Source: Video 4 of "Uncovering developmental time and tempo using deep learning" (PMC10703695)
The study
The authors film large numbers of zebrafish embryos during the first day of development and train a neural network (a Twin Network) to score how similar two embryo images are. They use the scores to estimate developmental age and tempo and to compare embryos with each other.

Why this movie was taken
It is an example of a batch of siblings filmed together under the same conditions, used in the part of the study on variability between individuals. It shows 16 untreated wild-type embryos in a single field of view, each inside its chorion (the round outer envelope). The images are greyscale transmitted-light views; no fluorescent marker is shown. Training and aberrant-phenotype images in the study were taken with a 2x objective at 28 °C; the exact settings for this batch are not given in the caption. The printed clock gives hours:minutes post-fertilization (hpf) and runs from 01:30 to 25:26, about 4 min between distinct images (each appears to be shown twice). Scale bar 1,000 µm.

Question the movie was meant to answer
How alike are sibling embryos of the same age in their appearance and in the course of their development over the first day?

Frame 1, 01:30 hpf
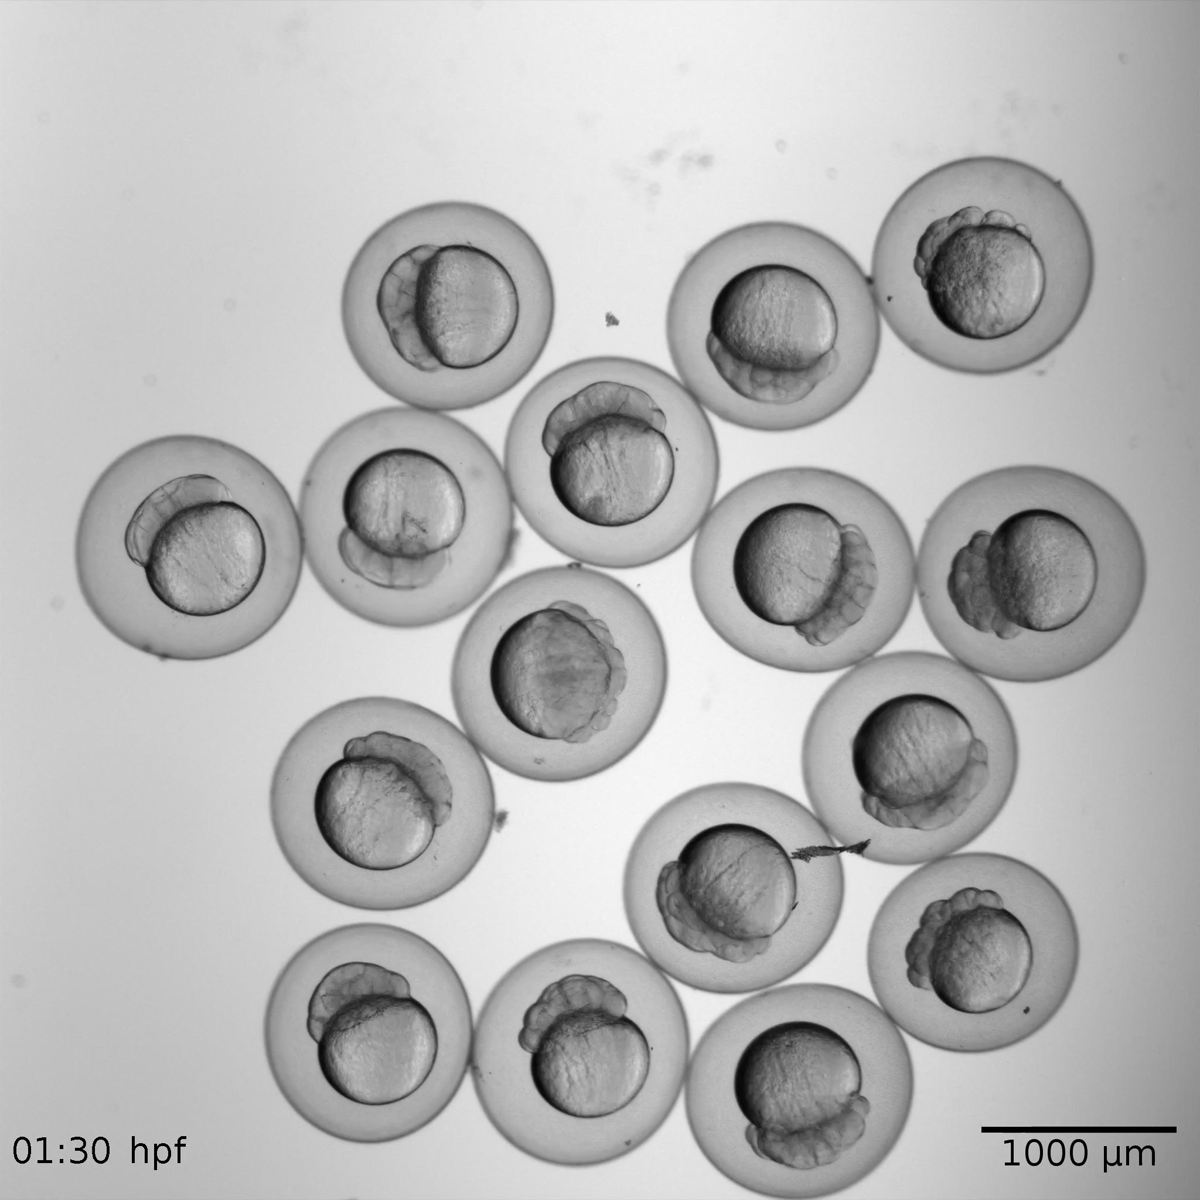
These sixteen sibling zebrafish embryos are in early cleavage: each carries large blastomeres on one pole of an undivided yolk cell, which is the maternal food store. At this age the cap divides rapidly without growing, so its cells become smaller each round, and maternal mRNA and protein drive the cycles, known from other work to last about 15 minutes at 28 °C. The marginal cells are normally still open to the yolk cytoplasm at this point. The chorion and its fluid-filled space protect the embryo and let it turn freely, so the animal pole faces a different way in each sibling.

The clock reads 01:30, when the standard series expects about 16 cells. The few, broad blastomeres fit that, though stacked cells and oblique views prevent an exact count. Some caps are smooth arcs with faint cell borders, while others are knobbly with rounded cells; because blastomeres change shape through each cycle, siblings may be minutes apart in phase, although viewing angle could explain part of this.

Fifteen embryos hold their blastomeres in a compact, raised cap. In the central one they form a flat, ragged rim spread wide over the yolk, probably from weak adhesion or irregular cleavage. Sharing one dish and one clock, the siblings will show whether small early differences persist, widen or become negligible as the body is built.

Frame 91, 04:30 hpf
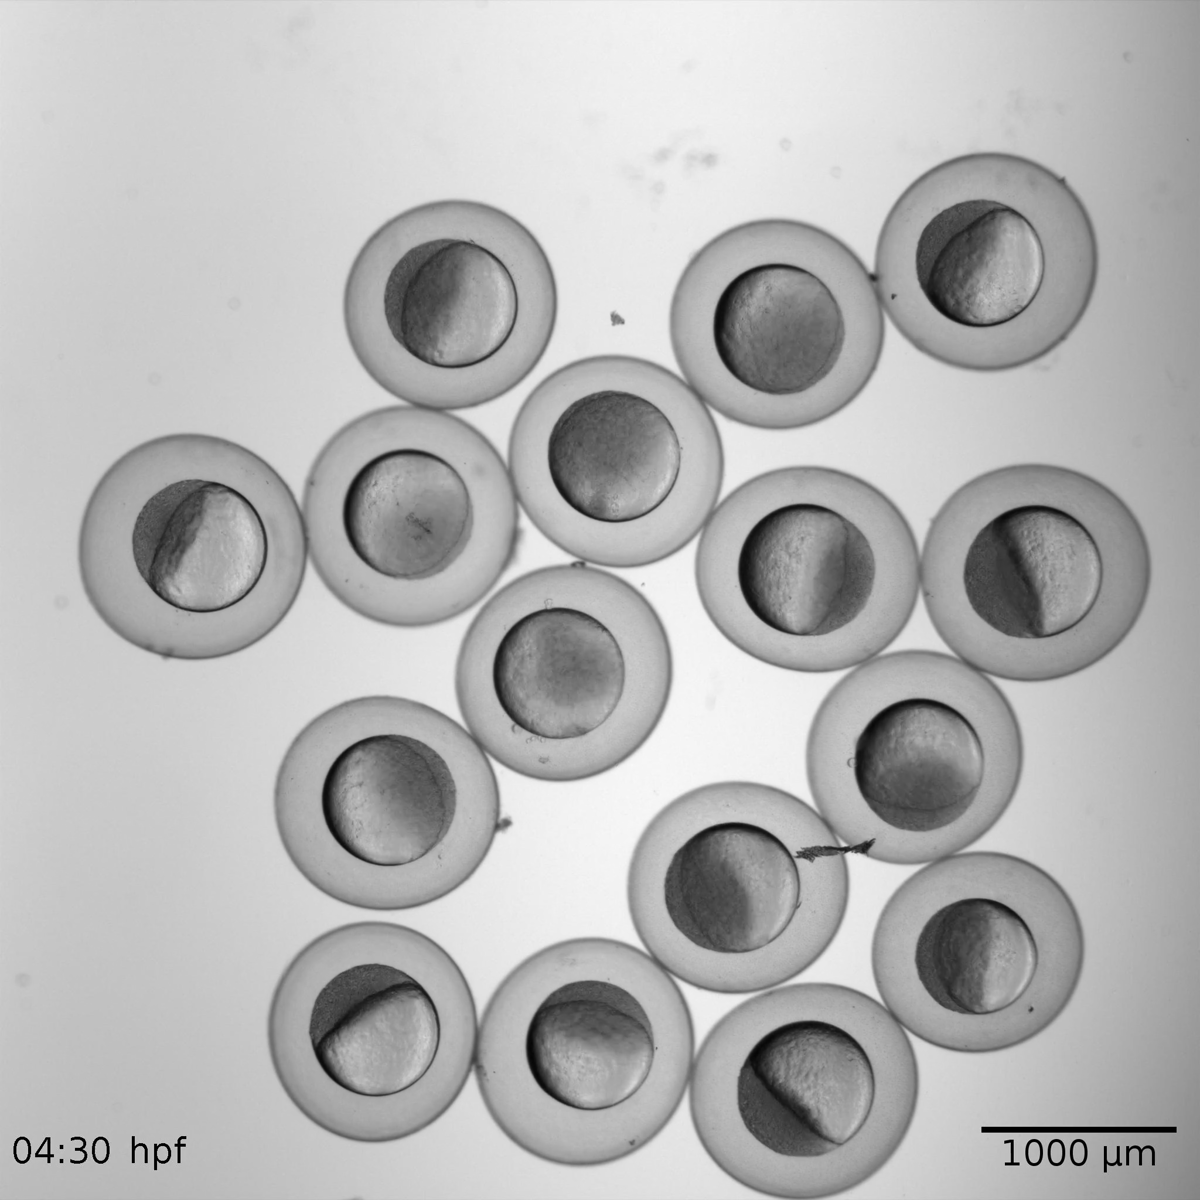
The embryos have passed from cleavage into late blastula, turning caps of large blastomeres into thousands of small cells on a yolk they now join in one round outline. Division without growth shrinks the cells: individual blastomeres are still distinct at about 02:00, but the cap is finely granular by 03:00. The raised cap then settles, and the profile is nearly spherical by about 04:00. In zebrafish generally, cycles lengthen and zygotic transcription rises near 3 hpf, as marginal cells fuse with the yolk to form the yolk syncytial layer. By 04:30 the yolk should be doming upward as the blastoderm thins into epiboly; rotation hides this in many siblings.

Most siblings stay close in stage; the leftmost is coarser-celled at 02:30, perhaps a division behind, and hard to tell apart by about 03:30. The central embryo takes another course. By about 03:00 its flat rim gives way to a small mound of fine cells on a broad clear shoulder that carries few, probably because outer furrows failed, as happens in maternal *cellular island* mutants (PMC2686166). From about 04:00 loose cells lie in its chorion fluid. Shedding alone need not mark failure: the sibling just below the rightmost one also has a few loose cells from 02:02, beside a normal cap.

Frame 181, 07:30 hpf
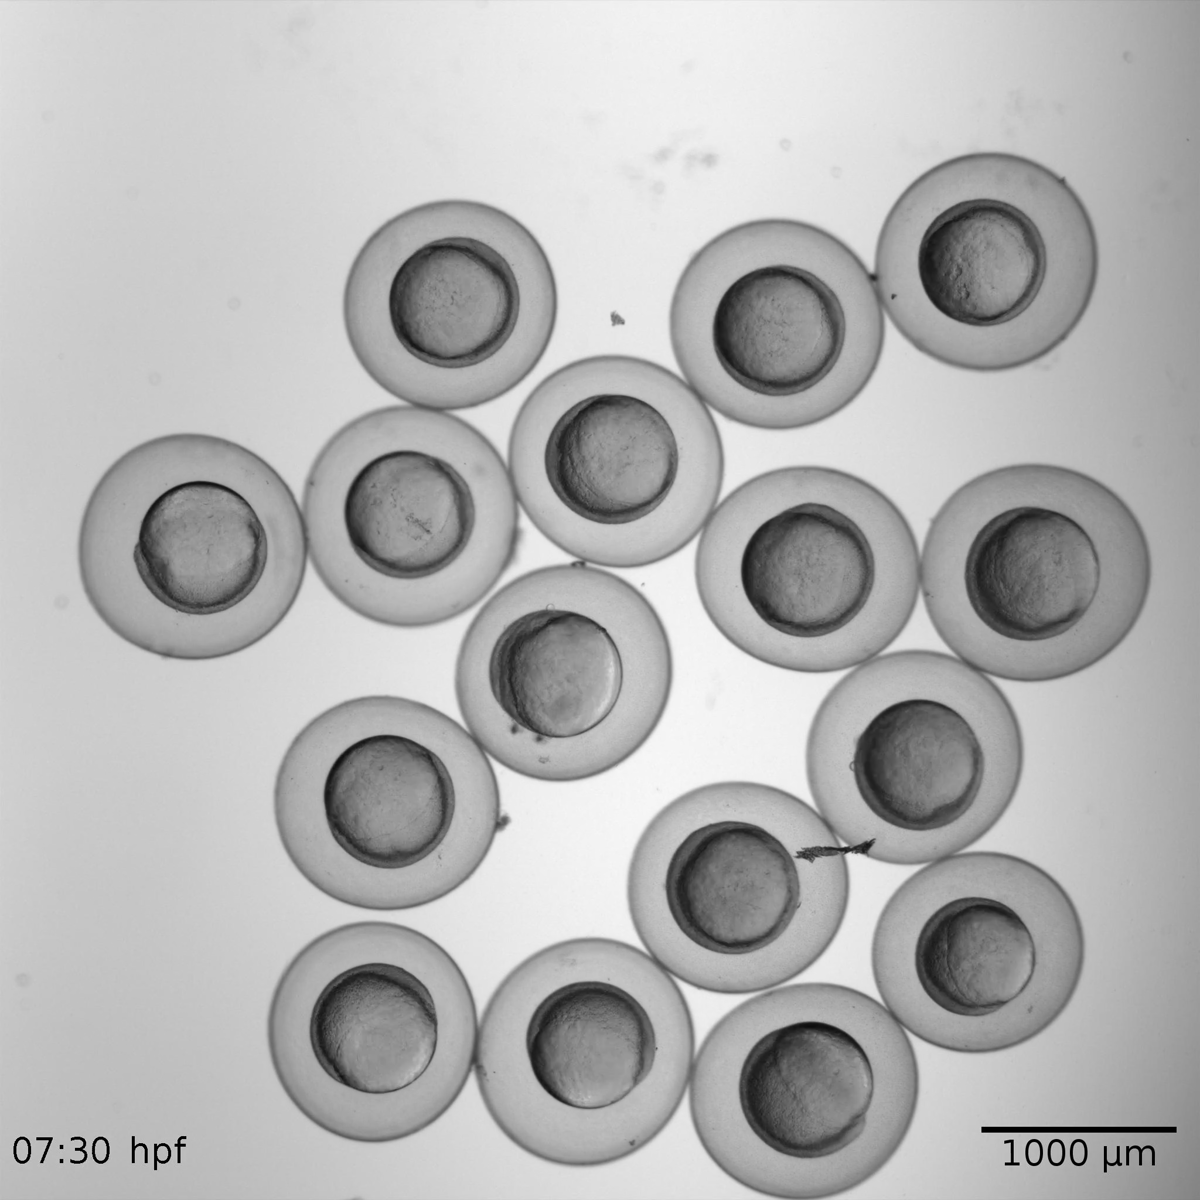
The siblings have gone through epiboly into gastrulation: the blastoderm thins and spreads over the yolk while the body layers begin to form. The rightmost embryo, still side-on early in the interval, shows its cap flattening and its margin advancing toward the vegetal pole. Most others turn as they spread, so the cells form an even sheet and then, from about 06:00, a thin rind around the yolk. That rind becomes thicker and darker on one side in several embryos, probably where internalized mesendoderm gathers at the germ ring and shield, though oblique views could mimic this. In zebrafish generally, the yolk syncytial layer and its actomyosin ring pull the sheet vegetally, while Nodal signalling drives mesendoderm inward.

Most siblings stay closely matched. The central embryo differs: by 07:30 its cells are heaped in a ragged crescent and much of its yolk looks uncovered, so its epiboly is probably delayed or uneven. Its loose cells darken from about 06:00, suggesting they are dying.

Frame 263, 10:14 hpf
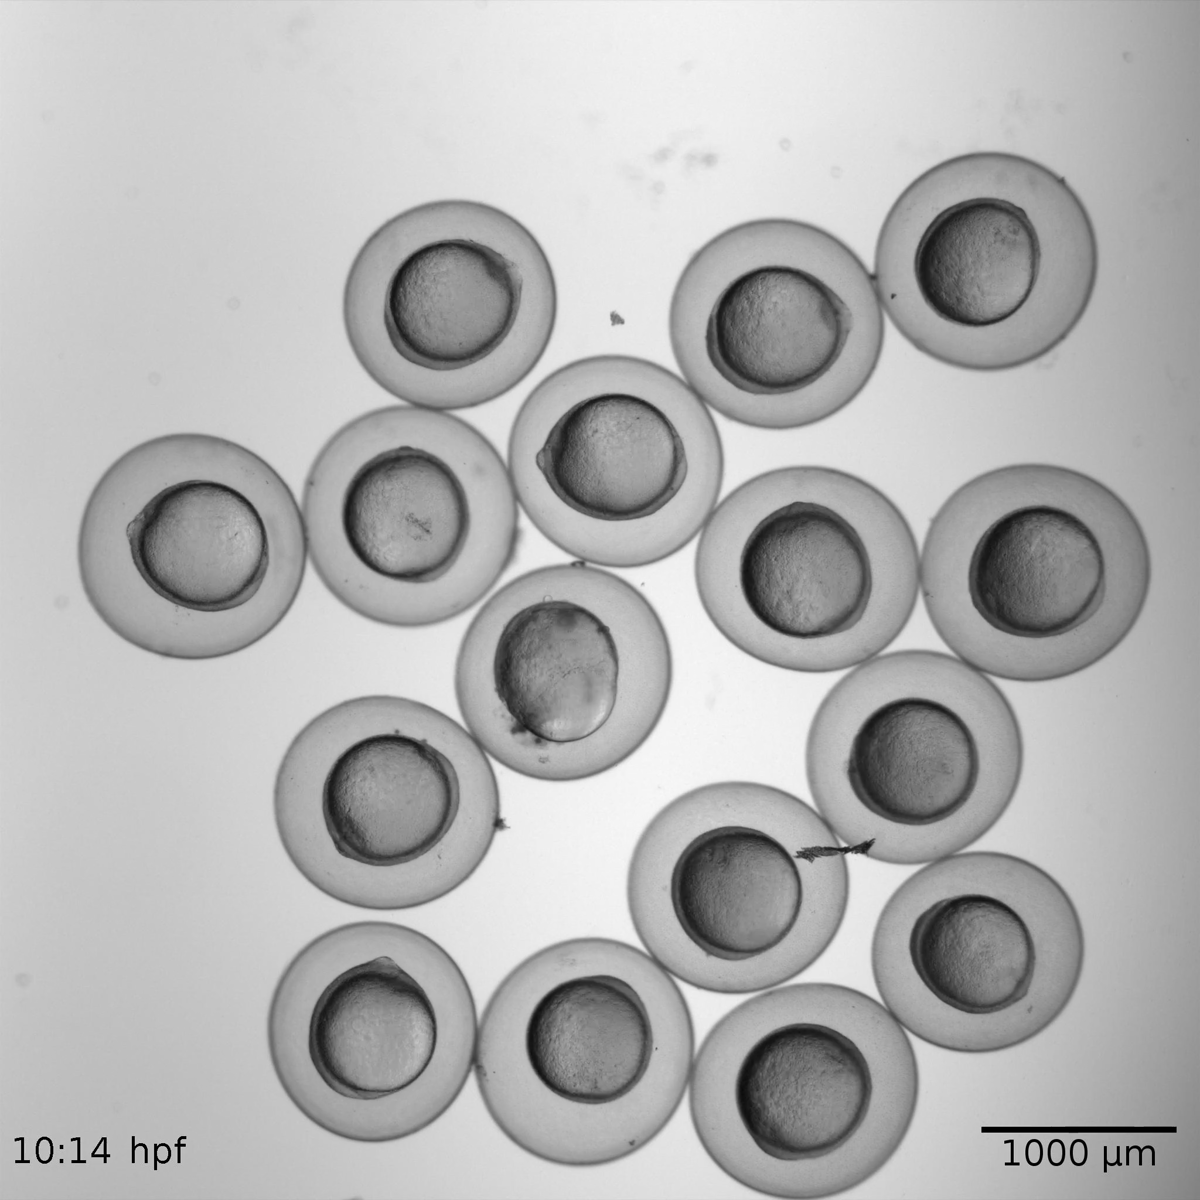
Fifteen siblings complete epiboly and begin laying out the body axis. The smooth, bare yolk still visible in several at 07:30, including the three along the bottom, is covered by about 08:50-09:20. In zebrafish generally, the marginal actomyosin ring closes the blastoderm over the vegetal pole while convergence and extension gather cells dorsally. From about 09:46, local swellings replace the even rind. By 10:14 the embryo just above the abnormal central one has two on roughly opposite sides, probably the anterior head rudiment (with the prechordal polster) and the tail bud. That fits bud stage, expected near 10 h at 28 °C.

Nine siblings also turn abruptly, within one or two images each, between 09:50 and 10:14, bringing their axis into profile; the bottom-left one changes from an even rind at 10:02 to a peaked outline at 10:10. The growing swellings probably shift the embryo's weight. When swellings first show therefore depends partly on this turn, not only on stage, and the remaining siblings may not be behind.

The central embryo's cells spread slowly, but clear yolk still bulges out at 10:14. The whole embryo becomes oval with a slight waist, probably because its margin constricts around yolk it has not enclosed. Dark debris accumulates beside it, supporting continued cell loss.

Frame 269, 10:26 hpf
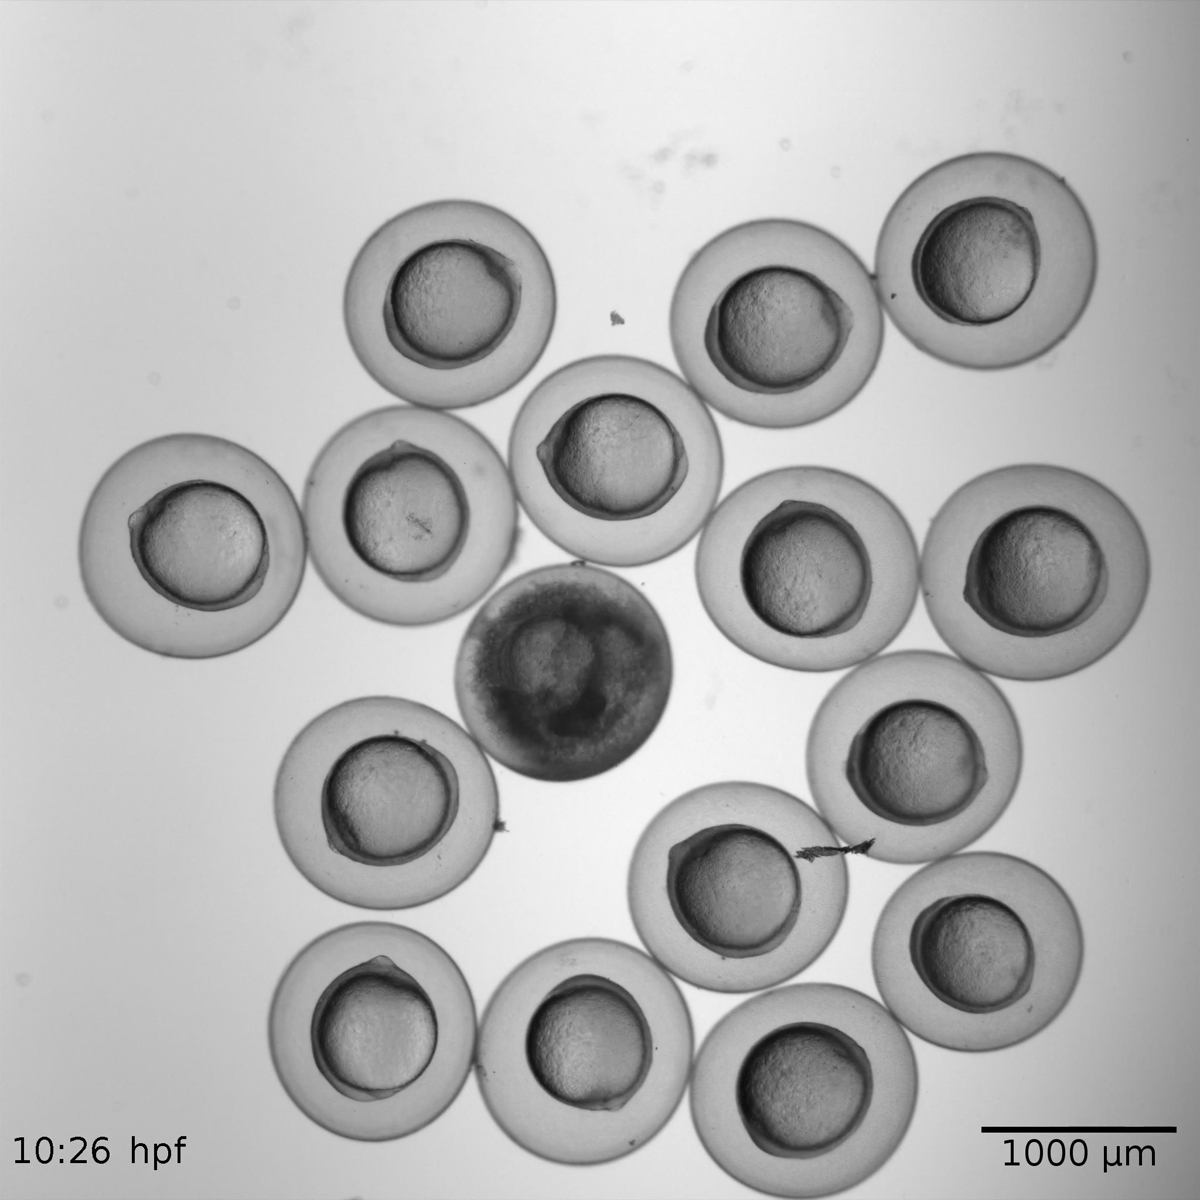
The central embryo dies within about 12 minutes as its yolk cell bursts. The waist seen at 10:14 deepens by 10:18 into a dark furrow, dividing the cell-covered part from the bare yolk, and hazy material already leaks out beside it. This supports the idea of a margin constricting around unenclosed yolk: in maternal *betty boop* mutants, the margin constricts prematurely within 20-30 minutes at half coverage and the yolk cell bursts (PMC2652113). Leakage and furrowing appear together, though, so collapse after a membrane tear could have deepened the pinch. By 10:22 granular material spreads around the remnant, and by 10:26 it fills the chorion. The opacity probably comes from yolk proteins precipitating in dilute fluid. The chorion stays round and retains the contents.

The other fifteen show no sign of harm. Three more, including the one below and right of the lysed embryo, turn within one image at about 10:18, so their head and tail swellings come into profile as their siblings' did minutes before. In the embryo up and left of it the swellings sharpen, consistent with head rudiment and tail bud growing as somite formation approaches.

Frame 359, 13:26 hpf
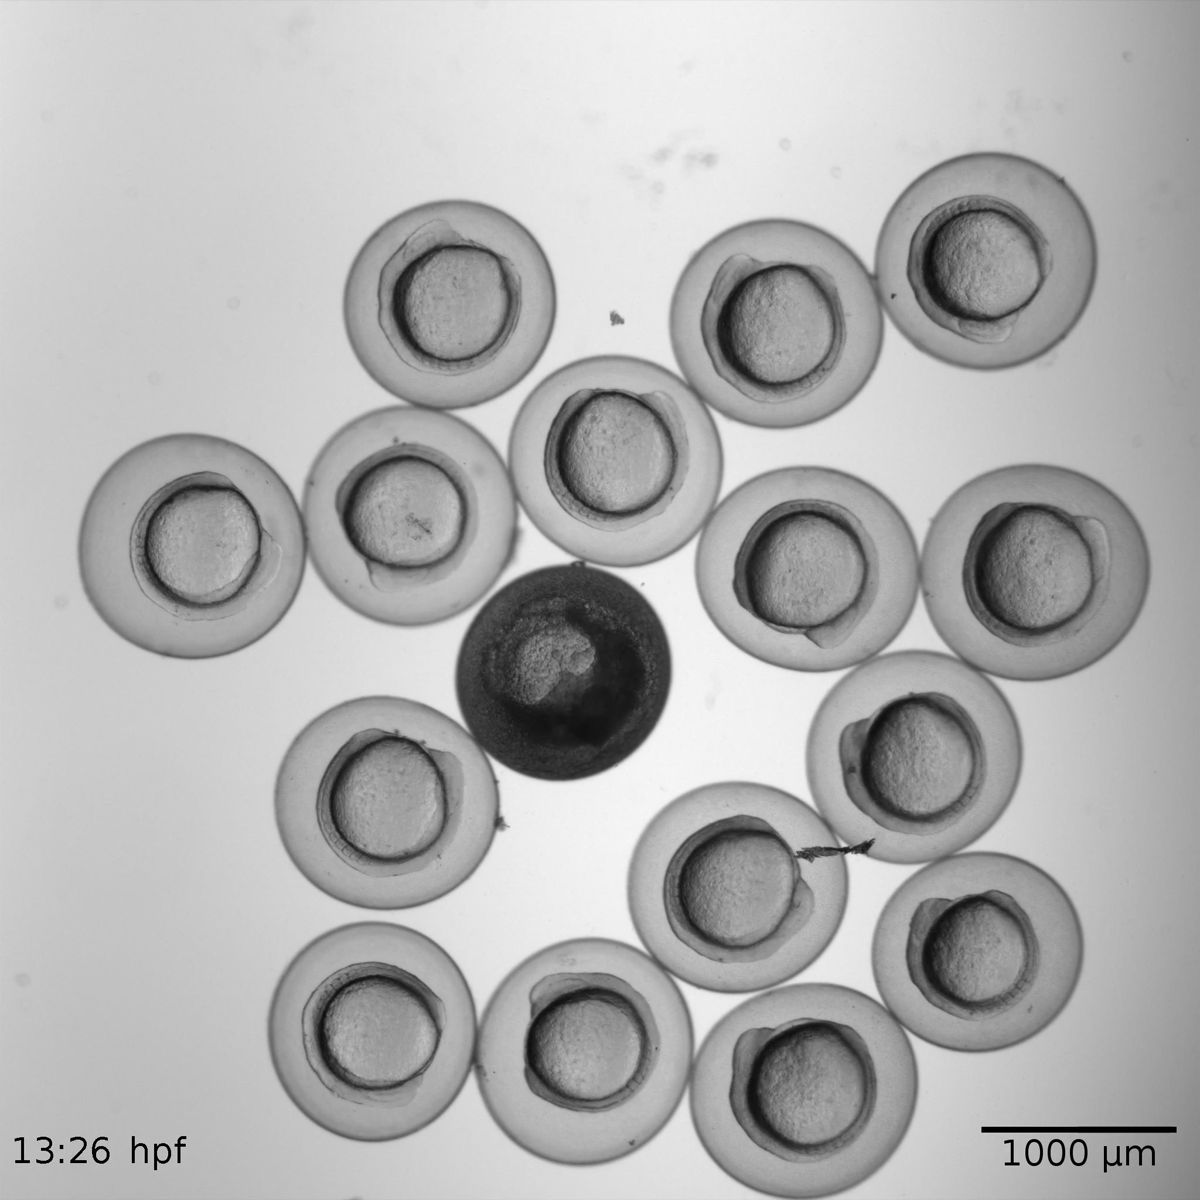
The fifteen living embryos lengthen their body axis around the yolk and enter segmentation. In the embryo just above the dead one, the two end swellings lie roughly opposite at 10:26 and are much closer by 13:26, so the body covers more of the yolk circumference. Its right-hand neighbour shows the same approach. Convergence and extension, guided by planar cell polarity signalling, probably drive most of this, with tail bud cells adding tissue behind.

Fine cross-borders in the trunk, clearest in the embryo left of and below the dead one, are somite boundaries. They are first legible there by about 12:38 and form a clear row of blocks by 13:26. The first somites probably formed earlier, unresolved: the standard series expects about eight or nine by now. In zebrafish generally, a Notch-linked oscillator of *her* genes sets their rhythm, while FGF and Wnt gradients set their position.

No survivor is obviously left behind, though viewing angle prevents comparing somite counts. The dead embryo's contents are largely opaque by 10:58 and its remnant clumps further; adjacent siblings develop normally.

